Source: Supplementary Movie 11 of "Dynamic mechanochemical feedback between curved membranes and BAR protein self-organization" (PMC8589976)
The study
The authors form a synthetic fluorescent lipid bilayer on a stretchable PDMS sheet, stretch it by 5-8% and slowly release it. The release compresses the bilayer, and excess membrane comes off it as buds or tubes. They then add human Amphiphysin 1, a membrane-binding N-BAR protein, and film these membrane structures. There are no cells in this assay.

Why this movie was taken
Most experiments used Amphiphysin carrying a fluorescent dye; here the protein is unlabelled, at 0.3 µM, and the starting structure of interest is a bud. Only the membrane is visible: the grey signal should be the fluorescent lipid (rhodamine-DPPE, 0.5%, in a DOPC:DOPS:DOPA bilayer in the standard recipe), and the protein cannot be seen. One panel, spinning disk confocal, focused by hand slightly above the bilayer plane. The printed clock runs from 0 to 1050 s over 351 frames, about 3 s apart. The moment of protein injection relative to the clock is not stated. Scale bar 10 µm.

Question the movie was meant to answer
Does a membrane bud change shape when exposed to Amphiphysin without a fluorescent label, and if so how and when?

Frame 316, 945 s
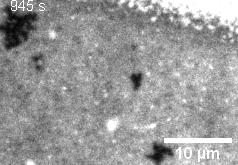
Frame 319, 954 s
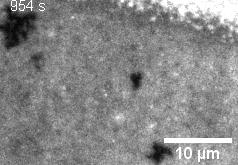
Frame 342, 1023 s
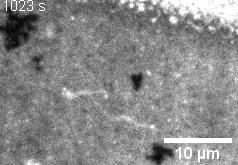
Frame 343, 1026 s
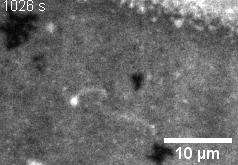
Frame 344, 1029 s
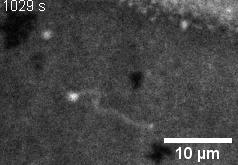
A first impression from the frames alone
The tube elongates while slack, so it is not simply a tether pulled by flow. Seen: the tube is bowed at 930 s, sharply bent at 1023-1029 s and wavy at 1050 s, with its path longer than the straight distance to the body, while net length increases. Known: a bare lipid tether in equilibrium with a tense membrane carries axial tension, so it straightens and retracts when force is removed. Inference: slack growth means axial force on the tube is near zero, as expected if a curvature-generating coat stabilises or extends it. Drag on a roughly 1.5 µm body in water would also need flow of hundreds of µm/s to supply about 10 pN. The notes used floppiness to suggest sparse coating, but slackness together with growth is also an argument for a curvature-inducing coat. Very low membrane tension is the main alternative.

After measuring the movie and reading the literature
Membrane tube grows while floppy, as authors describe
A thin tube growing out of one membrane bud is bent and floppy while it lengthens, but at least one tube filmed without Amphiphysin is even floppier, so floppiness is no sign of a protein coat; the better clue is that the control tubes seen did not keep growing.

The deciding tests are missing: no matched protein-free bud, force probe, washout or 3D trace exists here, and the protein is invisible. What follows rests on one tube.

A bud exposed to unlabelled Amphiphysin sits still for almost 15 minutes, then moves off on a thin tube. The first reader saw the tube bent while lengthening, and argued that it is not simply a tether pulled by flow and that slack growth points to a coat.

The observation holds. Contour length rises from 3.2 to 18.5 µm between 900 and 1050 s. Bending exceeds tracer noise in 13 of 51 frames, including 8 of 8 at 996-1017 s, where the anchor-to-body distance stays near 13 µm. Against it: the other 38 frames do not exceed that noise level, although bends are visible in several; the 2.6 µm gained in that window is not retained over the next frames; and when the body moved back, traced contour shortened too. Projection or tracing may account for part of the gain.

The first half of the interpretation is reasonable. A bare thin tether carries tens of piconewtons; a chain this bent would carry perhaps 0.005-0.2 pN (inference). That does not mean no flow: the tube keeps to one sector and is more extended than a free chain of 1 µm persistence length. A drift of micrometres per second could orient it without causing growth.

The second half fails as stated. In pre-injection Movie 2 one tube folds to an end-to-end/contour ratio of 0.53, and is slacker than Movie 11's minimum in 10 of 30 frames. In Movie 4, with Neutravidin, long wavy tubes are present to 1090 s. This meets the slackness part, not the growth part, of the reader's own refutation test. What separates Amphiphysin is growth: bent tubes extend from buds in 2 of 2 other Amphiphysin movies, and sustained neck elongation was seen in 0 of 3 controls, all by eye; the paper reports the same contrast. Coat-driven growth remains the best account for that reason, but cause is untested here. I-BAR-coated tubes were likewise no stiffer than bare ones of equal width (PMC4956757).

The paper already holds most of this: low-tension tubes without pulling force, a wavy elongated tube in Fig. 3a, elongation attributed to Amphiphysin, and in review floppy tubes, a 1 µm persistence length and no imposed flow. Suppl. Fig. 4a was not available. The contour-versus-distance trace and force scale are a small addition.

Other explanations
1) The slackness comes from low tension in the preparation, not from a coat: about 90% for the slackness itself. For: one tube in pre-injection Movie 2 falls from E/L 0.99 to 0.53 in 13 s and is below Movie 11's minimum (0.77) in 10 of 30 frames; wavy tubes at the pattern edge in Movie 4 are present to 1090 s with Neutravidin, which the paper says does not specifically bind; the paper calls its tubes low tension with no pulling force. Against: the measured Movie 2 tube did not grow (28 to about 22 px in frames 1-24), so this does not explain growth.
2) Weak flow orients and mildly extends the tube: about 50% as contributor, under 10% as sole driver. For: the body keeps one sector, direction drifting from 185° to 159°; a free chain with persistence length 1 µm and L 18 µm would have rms E near 6 µm, 17 µm is seen; about three tubes in Movie 9 point the same way by eye. A flow of about 0.5-20 µm/s on a 0.5 µm radius body would suffice (inference). Against: authors imposed no flow; E was flat while traced L rose at 996-1017 s, with the caveat above.
3) Growth without protein, by bud-to-tube relaxation or compression: about 10%. Against: the paper's controls go tube to bud. For: no matched protein-free bud was measured, and control tubes do change projected length.
4) Bending is tracing noise or projection: under 5% for the bends at 1002-1020 s (by eye a check, above null); projection cannot make a straight tube look bent. But it is about 40% likely that much of the 996-1017 s contour gain is projection or tracing.

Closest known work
Nearest: PMC8589976 (source, opened): same movie; elongation attributed to protein, no pulling force, low tension, floppy tubes. Left as new: L against E during growth and an inferred force scale, for one tube.
PMC4956757 (opened at passages): I-BAR-coated nanotubes in GUVs are semi-flexible (persistence length about 4 µm), no stiffer than bare tubes of the same width. Same lesson, that flexibility does not report a coat; differs in I-BAR, inward tubes, no growth from buds.
PMC5576516 (opened by word search): pulled tethers with trap-measured force in a BAR-scaffold context; differs in external pulling and tensed GUVs.
PMC6081385 (abstract only): protein-free charged GUVs form nanotubes on deflation.
PMC4614383 (abstract only): amphiphysin/BIN1 scaffolds by cryo-EM.

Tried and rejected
Automatic segmentation of Movie 2 picked pattern edges and was discarded; one isolated tube was traced instead, and its frames after 24 are unreliable because brightness changes. The correlation of frame-to-frame changes in L and E (r=0.67) does not support independent contour growth; it is weak evidence either way because L contains E and noise is large. Radius from lipid brightness and bud shrinkage were not attempted (saturation, changing display level, focus above the bilayer). Not done before the call budget ran out: tracing Movies 9 and 10, measuring the edge tubes in Movie 4, counting buds in the controls.

